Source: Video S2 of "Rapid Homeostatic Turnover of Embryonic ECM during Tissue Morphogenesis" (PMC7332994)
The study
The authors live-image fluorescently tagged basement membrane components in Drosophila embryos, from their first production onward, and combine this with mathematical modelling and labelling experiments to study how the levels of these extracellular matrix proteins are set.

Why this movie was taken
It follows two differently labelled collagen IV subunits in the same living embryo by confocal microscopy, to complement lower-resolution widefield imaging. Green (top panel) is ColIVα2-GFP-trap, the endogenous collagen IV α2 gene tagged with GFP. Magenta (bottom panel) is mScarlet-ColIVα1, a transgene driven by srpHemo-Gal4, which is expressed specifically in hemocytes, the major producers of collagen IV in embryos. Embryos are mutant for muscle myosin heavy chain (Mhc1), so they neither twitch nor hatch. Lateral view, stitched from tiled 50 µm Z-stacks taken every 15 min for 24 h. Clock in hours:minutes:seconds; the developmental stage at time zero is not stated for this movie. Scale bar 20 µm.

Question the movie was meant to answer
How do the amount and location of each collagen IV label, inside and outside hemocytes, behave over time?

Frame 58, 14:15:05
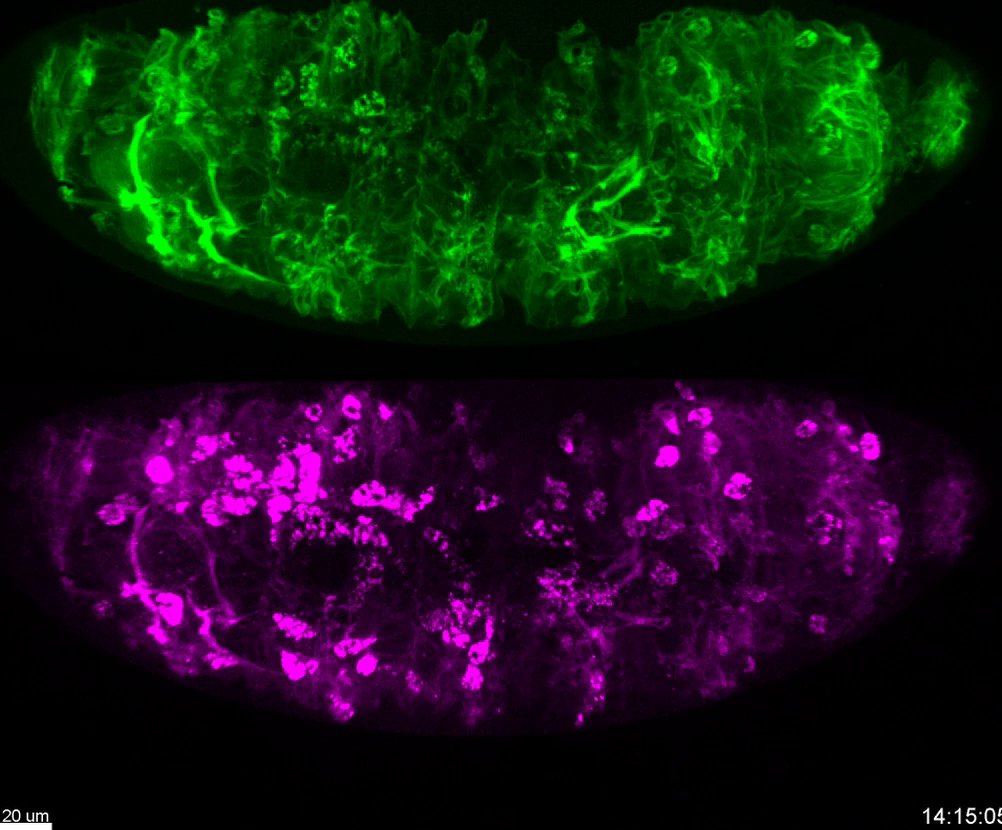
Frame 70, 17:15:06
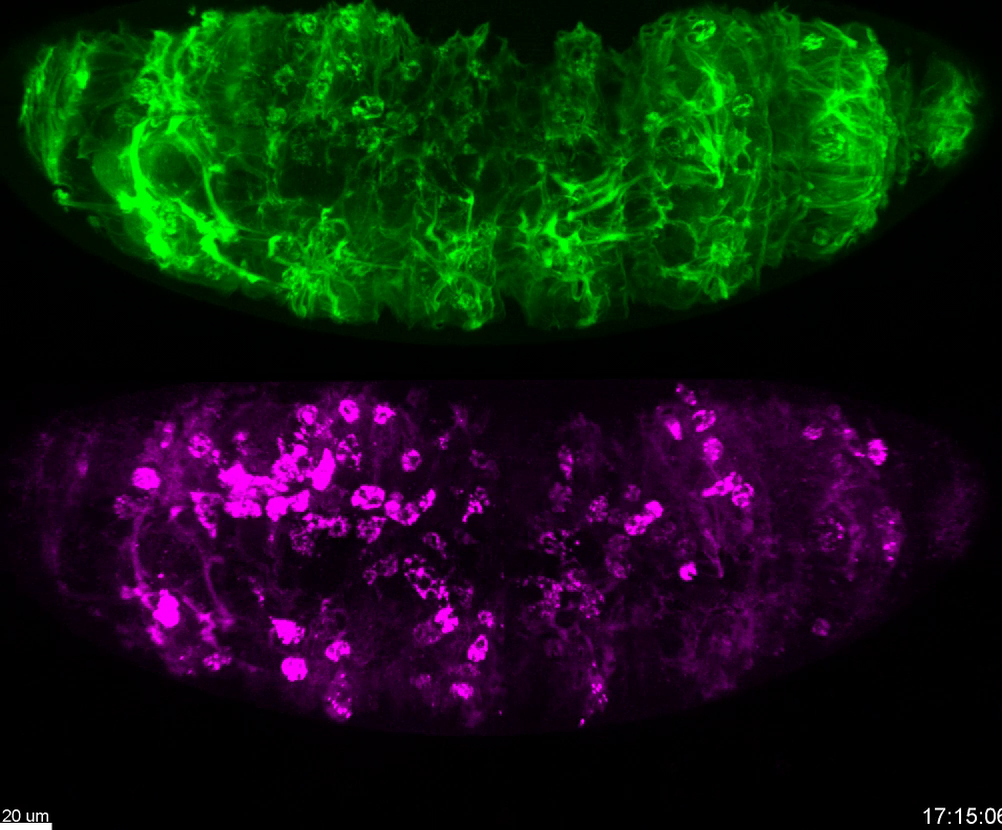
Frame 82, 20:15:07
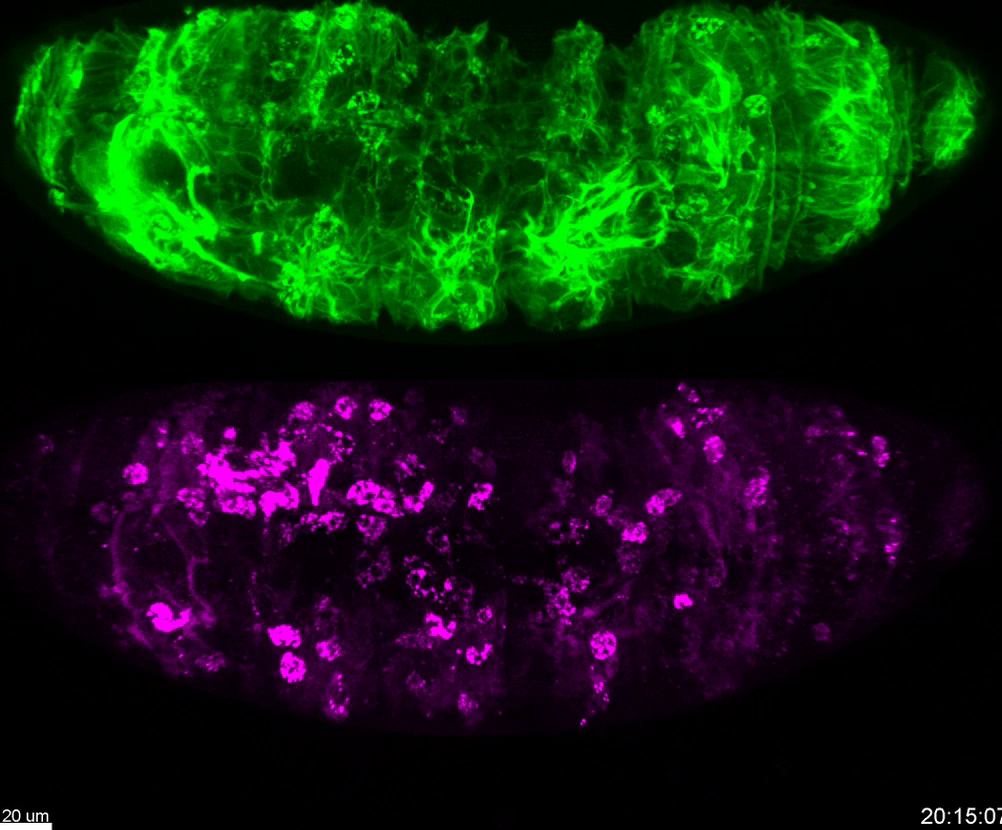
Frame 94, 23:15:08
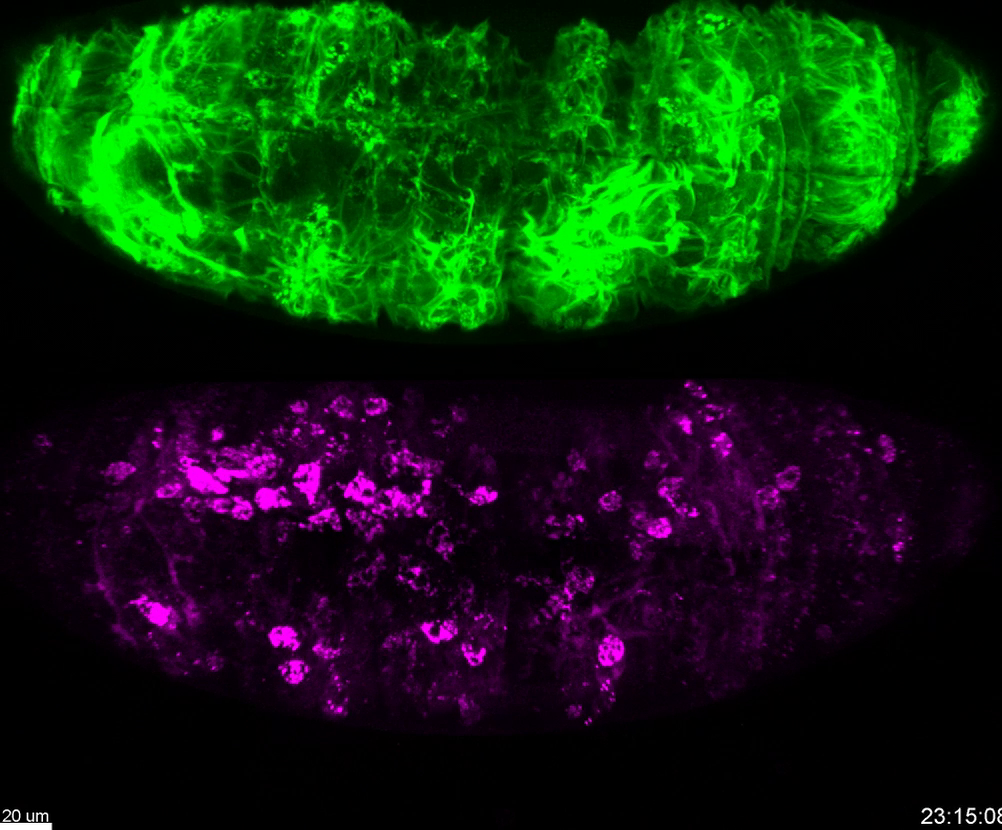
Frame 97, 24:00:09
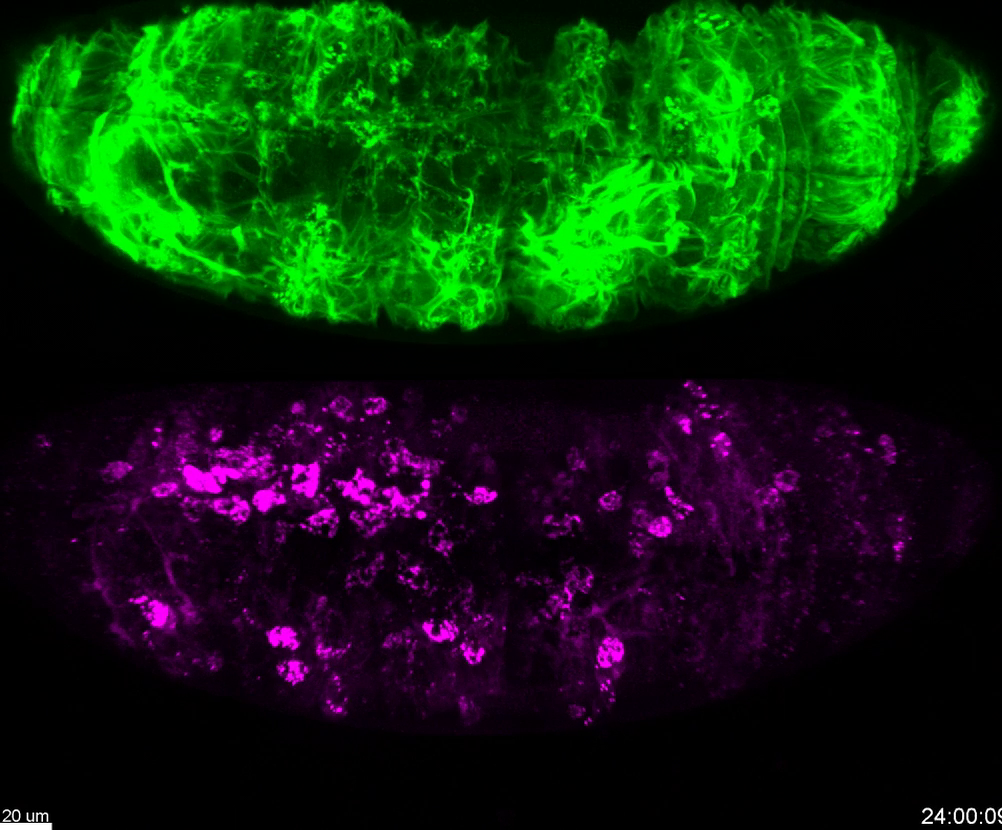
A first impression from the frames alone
The same matrix structures lose mScarlet-α1 while keeping or gaining α2-GFP. Seen: anterior arcs marked by both labels lose mScarlet-α1 until only faint traces remain. α2-GFP in the same area stays or rises, and bright mScarlet hemocytes persist nearby. Established: α1 and α2 form trimers, and the driver supplies only labelled α1. Inference: collagen IV is probably being exchanged within matrix that looks stable or growing, with later trimers using unlabelled endogenous α1. So the amount of matrix may reflect continual replacement, not simple build-up. Faster mScarlet bleaching or loss of the tag is not excluded.

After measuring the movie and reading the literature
Collagen scaffold is replaced while it grows
In one fly embryo, 126 of 127 matrix patches lost an early red-tagged collagen chain while its green-tagged partner chain rose, which fits the collagen turnover the source paper already reports and plots from this same type of recording.

What this movie cannot decide comes first. It has no sparsely imaged mScarlet control, no tag swap and no alpha2 photoconversion, so bleaching of the red tag is not excluded by the movie itself.

Collagen IV in the embryo comes mainly from hemocytes. Here alpha2 is green at its own gene, and red alpha1 comes only from a hemocyte driver that wanes. If matrix were laid down and kept, red should level off as the driver fades. If it is replaced, red should fall while green holds or rises.

In this one embryo, red outside hemocytes fell in 127 of 127 tiles between frames 51-55 and 93-97, and green rose in 126 of 127. Whole-embryo red outside cells peaks near 9.5 h. Strand by strand the case is weaker. In four hand-traced strands red fell in four, but green rose in one, stayed within 6% in two and fell in one. With late fixed masks, five of seven structures show both changes; the main arc's red rose and the second arc's green fell. So 'keeping or gaining green' is right by area and holds in most, not all, strands. Hemocytes stay red, though their masked area halves.

The widefield movie and the mEos movie agree, two of two.

Turnover is the best explanation, at about 0.8, and leans on the paper's other experiments. Photoconverted mEos-alpha1 fades in hours (Figure 2E-G). Dissected cords lose red and are offered by the authors against bleaching. Against this, green in those cords also falls, not significantly, the bleaching control is for GFP only (Figure S1B), and the driver reporter is still above half at 16 h, so the chase is incomplete, as the authors concede. That replacement trimers carry endogenous alpha1 is untested.

None of this is new. The nearest paper is the source itself: Figure S3A-D quantifies this recording outside and inside hemocytes, n = 3, with arrowheads on matrix that loses red as green rises. The alpha1 photoconversion the reader asked for is Figure 2E-G.

I looked for a remainder in regional turnover, which is known in mouse hair follicles and named as open for flies. Three large regions suggested a faster tail, but the tile count did not bear that out: 0.58 at the posterior end against 0.48 in posterior trunk. I do not put it forward.

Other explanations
1. Faster mScarlet bleaching in matrix without resupply: about 0.12 as main cause. For: loss in every one of 127 tiles is also what bleaching predicts; the imaged-versus-spared control is GFP in widefield only (Figure S1B seen). Against: red loss is uneven, late/early ratio 0.18 to 0.99, though depth, halo and resupply could do that; dissected cords lose red. I no longer use a tail-against-trunk difference as evidence: tiles did not reproduce it. 
2. Loss of the tag from intact collagen: about 0.05. No test for mScarlet. mEos-alpha1 also disappears, but tag cleavage could do that too. 
3. mScarlet-alpha1 in less stable assemblies: about 0.03. Against: the transgene rescues alpha1 mutants, and in PMC10694668 only the alpha1-alpha2-alpha1 form was deposited. 
4. Drift, refocus or hemocyte halo: under 0.05 as main cause. The f45-48 step is small and in both colours. Halo clearing probably adds to diffuse red loss, since rings around strands also fall.

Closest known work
Nearest: PMC7332994 (opened), the source: same movie, same observation, same conclusion. Left as new: nothing established; only a per-tile and per-strand count in one embryo. 
PMC11629887 (opened, passages): mouse Col4a2 photoconversion, signal replaced in 8-10 h at the lower stalk but retained in the upper stalk; same kind of result, other animal, regional. 
PMC9302511 (opened, passages): review by the first author; says local turnover differences could not be measured by their method and are worth examining. 
PMC10694668 (opened, passages): trimer composition in Drosophila. 
PMC10390342 (opened for turnover terms; only reference-list text returned). 
PMC7988239: abstract in search only. Keeley et al. 2020: seen only as a citation.

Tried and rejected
Regional turnover difference: suggested by three large regions, not upheld for the tail by tiles. 
Half-lives per filament: not quotable; fixed masks gave unstable values including a rise in the main arc, and fixed traces slip off moving strands. 
Red puncta left as matrix clears: 518 (f49) to 683 (f97) at the middle threshold, but unmasked area grew 155,856 to 207,724 px, so no gain per area. 
Hemocytes as a bleaching control: partly saturated and resupplied. 
Repeated or spliced frames: none seen.

